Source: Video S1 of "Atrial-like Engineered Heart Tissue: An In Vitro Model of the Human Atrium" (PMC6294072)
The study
The authors differentiate cardiomyocytes from human induced pluripotent stem cells with or without retinoic acid (1 µmol/L, days 4 to 7), cast them in fibrin as 3D strips called engineered heart tissues (EHTs, 1 million cells each), and compare gene expression, contraction and action potentials with monolayers and with human atrial and ventricular muscle.

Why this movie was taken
It shows one control EHT, made without retinoic acid, with no electrical pacing. The strip is held between two elastic silicone posts; movement of the posts is what the video-optical analysis uses to measure force and timing. Single greyscale view, no fluorescent marker. EHTs were analysed at 14 to 20 days, at 37°C. Mostly line C25, but the line is not stated for this movie. Scale bar 1 mm. Frame interval is not stated; about two thirds of the file's frames are repeats.

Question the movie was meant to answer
Does the unpaced strip move, and if so, how often, how regularly and with what time course?

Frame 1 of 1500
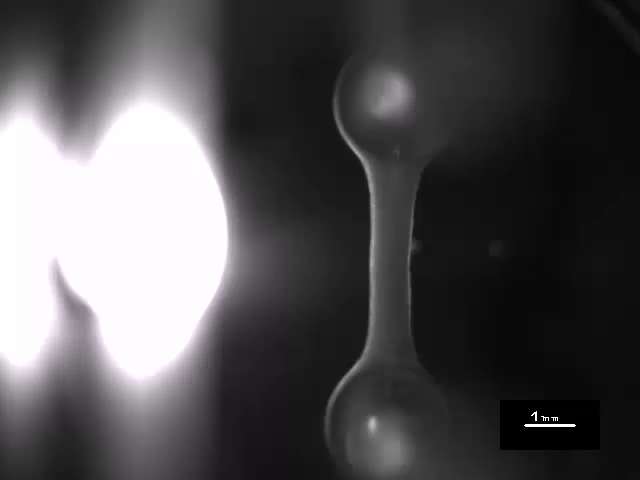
The cardiomyocytes in this strip, made from human induced pluripotent stem cells without retinoic acid, have been cast in fibrin and work as one small muscle. In tissues like this, cells and remodelled matrix compact the gel and align along the line of tension between the posts. A beat starts when some cells depolarise spontaneously, since stem-cell-derived cardiomyocytes keep an immature pacemaker activity. Gap junctions carry the action potential along the strip, calcium enters and triggers more release from the sarcoplasmic reticulum, and the sarcomeres shorten. The muscle then pulls the elastic posts inward, and they spring back and re-stretch it as calcium is cleared. With no pacing, any beating here must come from the tissue's own rhythm, and post movement will report its rate, regularity and time course.

The tissue is already well compacted: it forms a smooth-edged, continuous band about 0.8 mm wide at the waist, flaring into a loop around each post, with the posts roughly 6 to 7 mm apart. That shape fits a strip under steady passive tension. Individual cells and sarcomeres are not resolved, and a single frame cannot show whether the muscle is resting or mid-contraction, so this post spacing serves only as a provisional reference.

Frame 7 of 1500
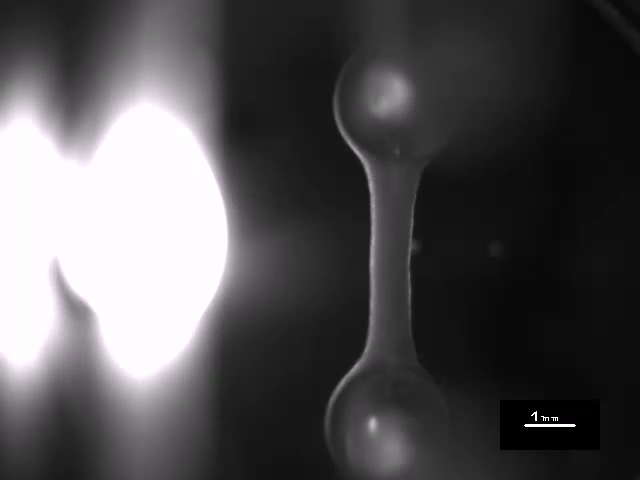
The strip holds its length: both posts, the waist and the small speck attached to its flank stay in place, with no shift beyond frame-to-frame flicker. The muscle is therefore neither shortening nor re-lengthening measurably here. It is most likely between beats, with cytosolic calcium low, few cross-bridges cycling, and the passive pull of the compacted tissue balanced by the bent posts. Electrical activity could still be under way, since a slow drift of pacemaker-like cells toward threshold would move nothing.

A plateau at peak contraction is less likely, because a twitch usually passes through its peak quickly, but it isn't excluded. Many of the file's frames are repeats and their interval is unknown, so this may be only two or three independent images. It makes the current post spacing a somewhat better candidate for resting length, and says nothing yet about beating rate.

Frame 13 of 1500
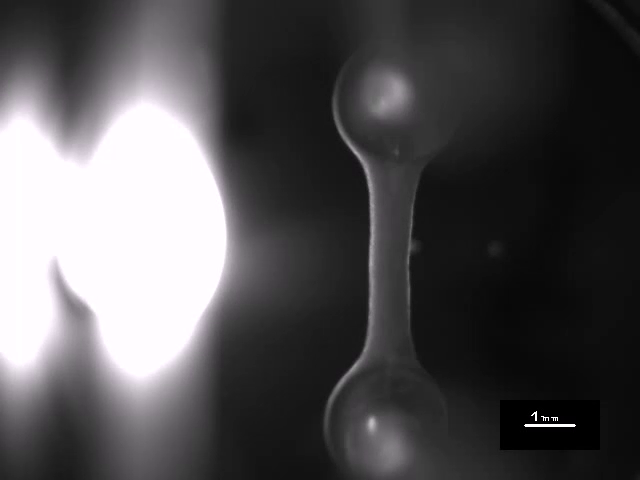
The muscle rests for most of this stretch and probably starts to contract at its very end. Through frame 10 the spacing of the two tissue loops does not measurably change; in frame 13 each loop sits about 0.01 mm further inward, just outside the scatter of the resting images. The tissue also shakes very slightly sideways, but the light reflex and the free speck shake with it, so that is the dish or camera, and a sideways shift can't bring the two ends toward each other.

The cardiomyocytes are therefore most likely in diastole until then, with the sarcomeres carrying little active force and the bent posts keeping the strip stretched. This strengthens the earlier spacing as the resting reference. The small inward step could be the foot of a twitch: an action potential has probably just spread, calcium is starting to reach troponin, and the first cross-bridges pull. On its own so small a step is only a provisional onset, and it says nothing about beating rate.

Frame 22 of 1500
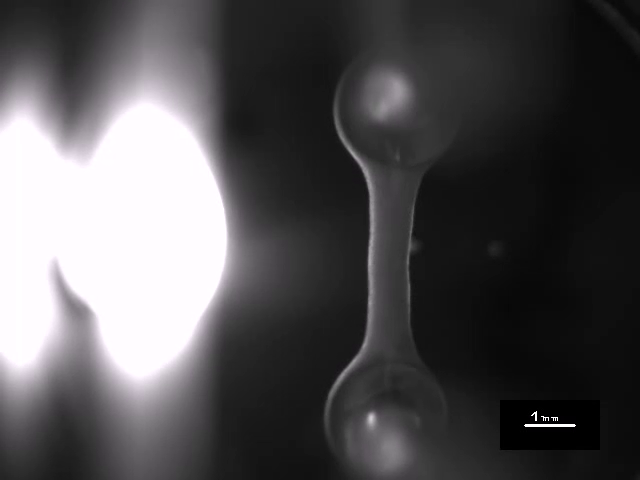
The muscle contracts fully and is already relaxing by the end. By frame 19 the tissue loop around each post has moved inward along the strip by about 0.16 mm, which shortens the muscle by roughly 0.33 mm, or about 5% of the post-to-post length. The waist thickens by about 3% at the same time, as a muscle that keeps its volume must when it shortens. The free speck and the light reflex hardly move, so this is a twitch, not the dish shifting. By frame 22 the muscle has given back about a third of the shortening.

With no pacing, the tissue's own pacemaker-like cells probably fired. Calcium entry and sarcoplasmic reticulum release then probably recruited cross-bridges faster than calcium was removed, until active force matched the pull of the bent posts and began to fall. Both ends move in step. That is expected even without fast conduction, because the two posts share the same tension, so end movement alone can't show how the action potential spreads.

The earlier spacing is now well supported as the diastolic length. One beat gives no rate or regularity.

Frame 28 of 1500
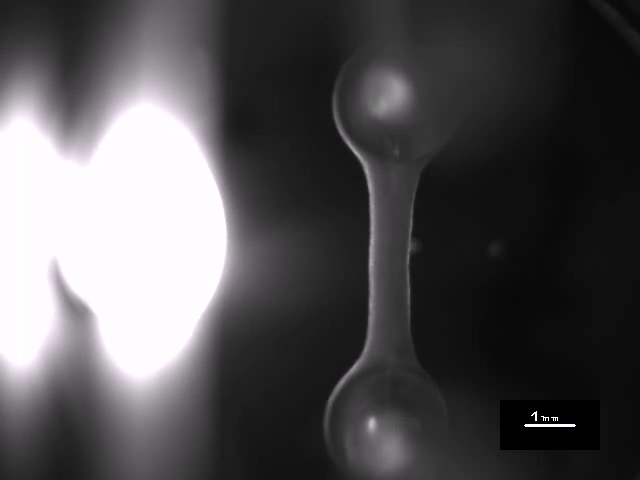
The muscle finishes relaxing: both tissue loops move back outward by about 0.1 mm each. That is the two thirds of the shortening still left after the peak, so the strip is close to its resting length again and the waist has thinned back. It re-lengthens in the same direction throughout, quickly at first and with a small slow remainder, and no second shortening interrupts it.

Underneath, calcium is probably being pumped back into the sarcoplasmic reticulum and expelled by sodium–calcium exchange. Calcium then leaves troponin, cross-bridges detach, and the bent posts, releasing stored elastic energy, re-stretch the tissue. The slow remainder may be the last cross-bridges letting go, or the passive viscosity of the tissue. Both ends recover together, as they must when they share one tension.

This completes one twitch with a brief peak, which argues against a sustained contracture. Rate and regularity need further beats.

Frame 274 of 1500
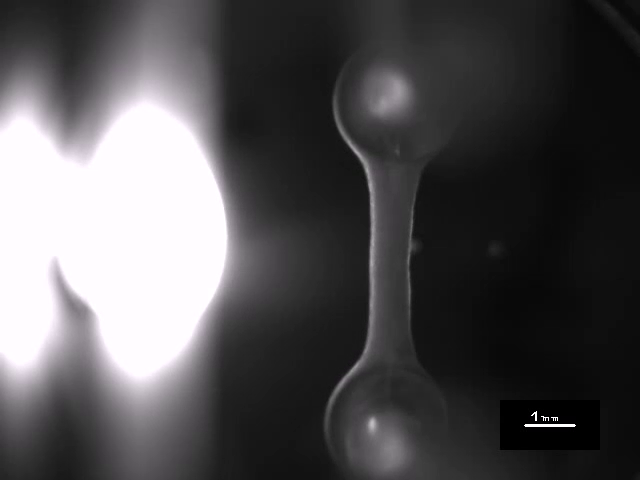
The tissue is beating on its own with a steady rhythm, and its mechanical state has not visibly changed. Nine more twitches occur, each again drawing the loops inward by about 0.16 mm, and by this frame the strip has relaxed to the same resting length and waist width. Pacemaker activity, conduction and calcium cycling have therefore kept working across these beats. There is no sign of creeping contracture, as incomplete calcium removal or failing ATP supply would cause, and no loss of twitch size.

The twitches begin about 26.7 file frames apart, with only small deviations. That suggests one dominant pacemaker site, although electrical activity is not measured. Most of the shortening takes four to five file frames, and most of the re-lengthening takes about as long, followed by a short slow tail and a rest at full length. Relaxation is thus about as fast as contraction here. Calcium removal and cross-bridge detachment probably keep up well, with the stretched posts helping to pull the muscle out again. The rest probably covers the slow depolarisation toward the next firing. Without the frame interval there is no rate per minute.

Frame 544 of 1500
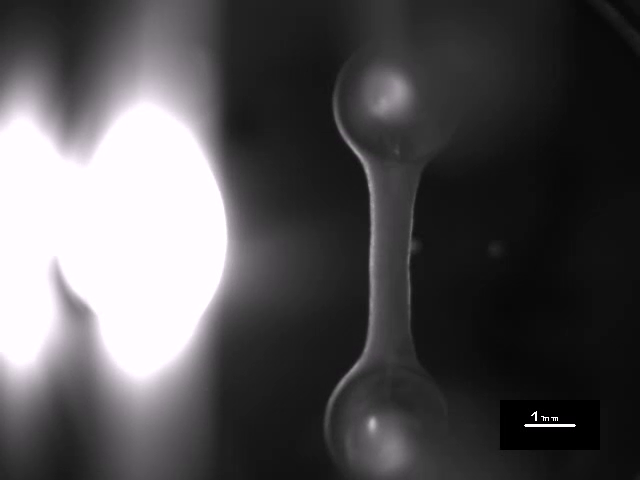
The tissue keeps its spontaneous rhythm and has not visibly changed mechanically. Ten more twitches follow one another about 26.8 file frames apart, each moving the loops inward by about 0.16 mm, and the strip returns to the same resting length and waist width. Diastolic tension and systolic shortening are stable to within about 1 to 2%, which argues against calcium overload, fatigue or progressive stiffening over these beats.

The time course also repeats: a quick shortening, a rounded peak, an equally quick re-lengthening with a short tail, then a rest. Calcium release, its removal and elastic recoil by the posts are probably keeping the same balance from beat to beat.

The camera scene shakes more in the later part of this stretch, but the reflex shakes too and the twitches are unaffected. A rhythm this even fits one dominant pacemaker region driving the whole strip, although only movement is seen here.

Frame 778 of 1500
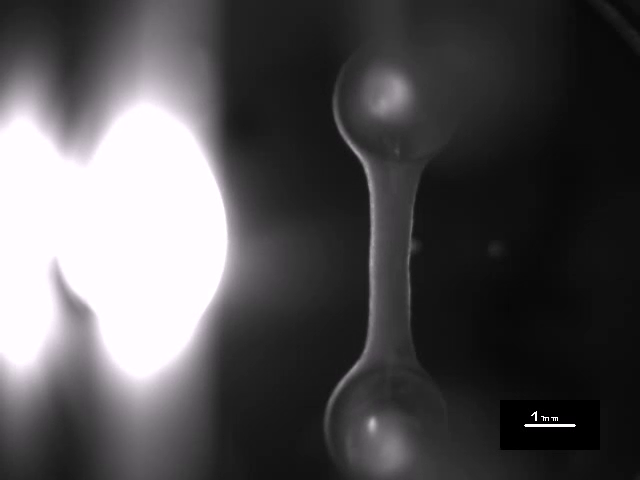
The tissue's steady rhythm is broken once, by an early beat. Six twitches come at the usual spacing of about 26.7 file frames. The next, peaking around frame 733, starts only about 19.5 file frames after the one before, just after the strip has fully re-lengthened. It is about 5% smaller, and the beat after it, peaking around frame 763, is about 7% larger. Both ends show the same changes, so this is not the dish shifting. By this frame the muscle is again at its resting length and waist width.

Some cells probably fired ahead of time. With a shorter rest, calcium release had probably not fully recovered, so the early twitch was weaker; calcium kept back in the sarcoplasmic reticulum would then strengthen the next one. Heart muscle is known for this post-extrasystolic potentiation, and in myocyte models it depends strongly on calcium released from the sarcoplasmic reticulum (PMC4552858).

The following pause, about 27.5 file frames, is hardly longer than usual and does not make up the lost time. The early beat therefore either arose at the pacemaker site or spread to it and reset it. Movement alone can't tell which, nor whether a small disturbance triggered it.

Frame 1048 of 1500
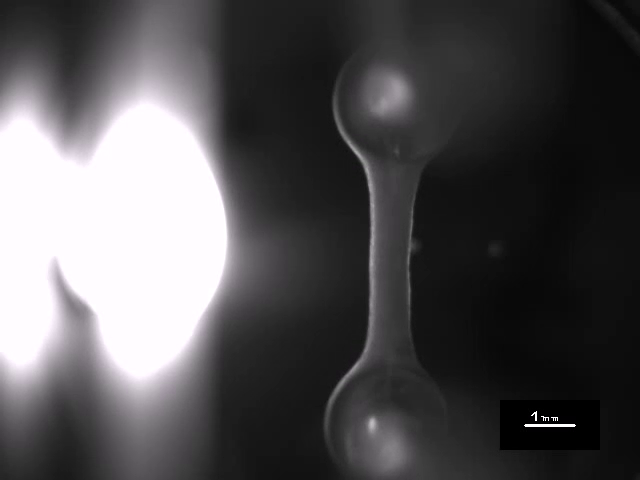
The tissue settles back into its steady rhythm after the early beat. Ten twitches occur. The first, peaking around frame 790, is about 3% smaller than usual, mostly at one end, and the next is about 2% larger; from then on the shortening is constant again at about 0.16 mm for each loop. This small, fading alternation follows the stronger beat. It fits a sarcoplasmic reticulum that gave out more calcium than usual and so had slightly less for the next release, before its load levelled out.

The twitches begin about 26.7 file frames apart, the spacing seen before the disturbance, so the pacemaker was reset but not lastingly sped up or slowed. By this frame the muscle is at rest, at the same length and waist width, with no visible contracture or weakening.

Each beat has the same form: shortening and re-lengthening are about equally fast, joined by a brief rounded peak without a plateau. Calcium activation and removal therefore probably balance only for a moment before cross-bridges detach and the posts recoil.

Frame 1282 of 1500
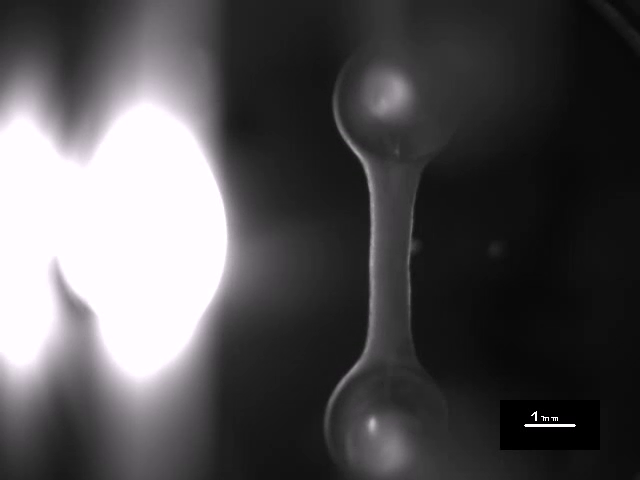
The tissue is still beating on its own, and its mechanical state has not visibly changed. Nine twitches follow one another about 26.7 file frames apart, each drawing the loops inward by about 0.16 mm, and the strip is back at the same resting length and waist width. Calcium cycling, energy supply and coupling have therefore probably kept pace, with no sign of contracture or fatigue.

Each interval lies within about 1% of the others, and shortening varies by about as little. No early beat or after-contraction appears, so the earlier disturbance left no lasting instability. A resting muscle that stays still between twitches gives no sign of spontaneous calcium release strong enough to move the posts.

So even a sequence fits a single dominant pacemaker region, with every beat starting from a similarly recovered calcium store.

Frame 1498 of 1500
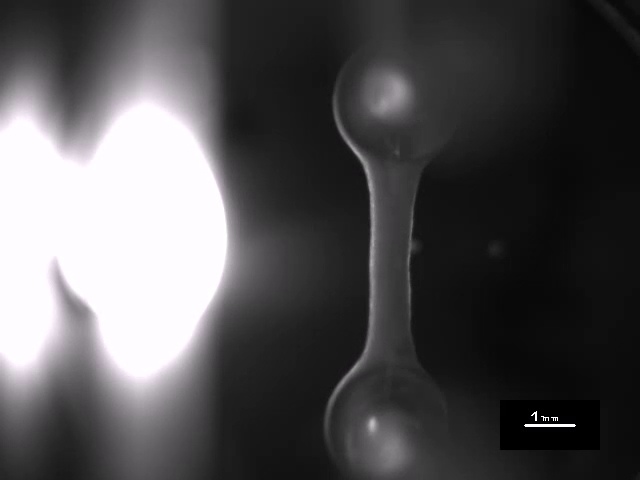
The tissue is still beating on its own at the end of the movie. Eight more twitches begin about 26.8 file frames apart, each moving the loops inward by about 0.16 mm. After the last one, peaking around frame 1483, the muscle is resting again at the usual length and waist width, with no after-contraction. The strip shows no contracture or fatigue, so calcium removal and energy supply have probably remained adequate.

The twitch form is unchanged. Most of the shortening takes four to five file frames, most of the re-lengthening takes about the same, and a rounded peak joins them. Because successive beats are caught at different phases, together they show this form more finely than a single beat can, and they show no plateau.

The unpaced strip therefore moves repeatedly, with brisk shortening, equally brisk recoil and a rest. Apart from the one early beat, its even rhythm fits one dominant pacemaker. Rate per minute remains unmeasured, as do action potential shape and atrial or ventricular identity.

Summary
The cardiomyocytes in this fibrin strip work as one small muscle, beating 56 times without pacing, from the first twitch (peak near frame 19) to the last (near frame 1483). Each beat probably begins in pacemaker-like cells, spreads through gap junctions, and raises calcium so the sarcomeres shorten. The tissue draws each end inward by about 0.16 mm, together about 5% of the post-to-post length, thickens by about 3% at the waist, and bends the elastic posts. As calcium falls and cross-bridges detach, the posts re-stretch it.

Most shortening takes four to five file frames and most re-lengthening about as long, joined by a brief rounded peak and followed by a slow tail and a rest. The muscle is back at the same resting length in frames 274, 1048 and 1498, so it shows no contracture, fatigue or arrest. One beat, peaking near frame 733, comes early and weak, and the next is stronger. Electrical activity, calcium and absolute force are inferred or unmeasured.

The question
The movie answers most of it. The unpaced strip clearly moves: compare resting frame 7 with shortened frame 19. It beats about every 26.8 file frames, and apart from one early beat the intervals vary by only about 1% (standard deviation). Rate per minute cannot be given without the frame interval. The time course is clear in relative terms: shortening and recoil are similarly fast, the peak has no plateau, and the muscle rests for roughly 40% of the cycle. Contraction and relaxation times in milliseconds are not available. In the paper's other tissue movie, presumably the retinoic acid one, twitches come about every 15.3 file frames with no comparable early beat; if both files share one frame rate, this tissue beats at a little over half that rate.

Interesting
The early beat starts about 19.5 file frames after the one before, roughly a quarter sooner than usual. It is about 5% smaller, the next about 7% larger and the one after about 3% smaller, and then the size settles. High confidence in the sequence, since both ends show it against about 1% normal variation. It fits incomplete recovery of calcium release followed by extra release from the sarcoplasmic reticulum, as in post-extrasystolic potentiation (PMC4552858); moderate confidence. Calcium imaging with programmed premature stimuli would test it, and ryanodine should abolish the potentiation if the reticulum supplies it.

The pause after the early beat is hardly longer than usual, so the rhythm was reset. The beat may have arisen at the dominant pacemaker or captured it from elsewhere. Voltage mapping would locate the origin; ivabradine, reported to attenuate automaticity in such cells (PMC6773847), would test whether funny current contributes.

The speck on the flank sits nearer one end, so uniform shortening should carry it about 0.03 mm toward the other. It moves less than 0.01 mm, and in the opposite direction. The shorter segment may therefore shorten proportionally more than the longer one, unless the speck does not ride with the tissue. Equal movement of the two ends says little here, because both posts carry the same force. Low confidence. Tracking beads along the strip would decide.

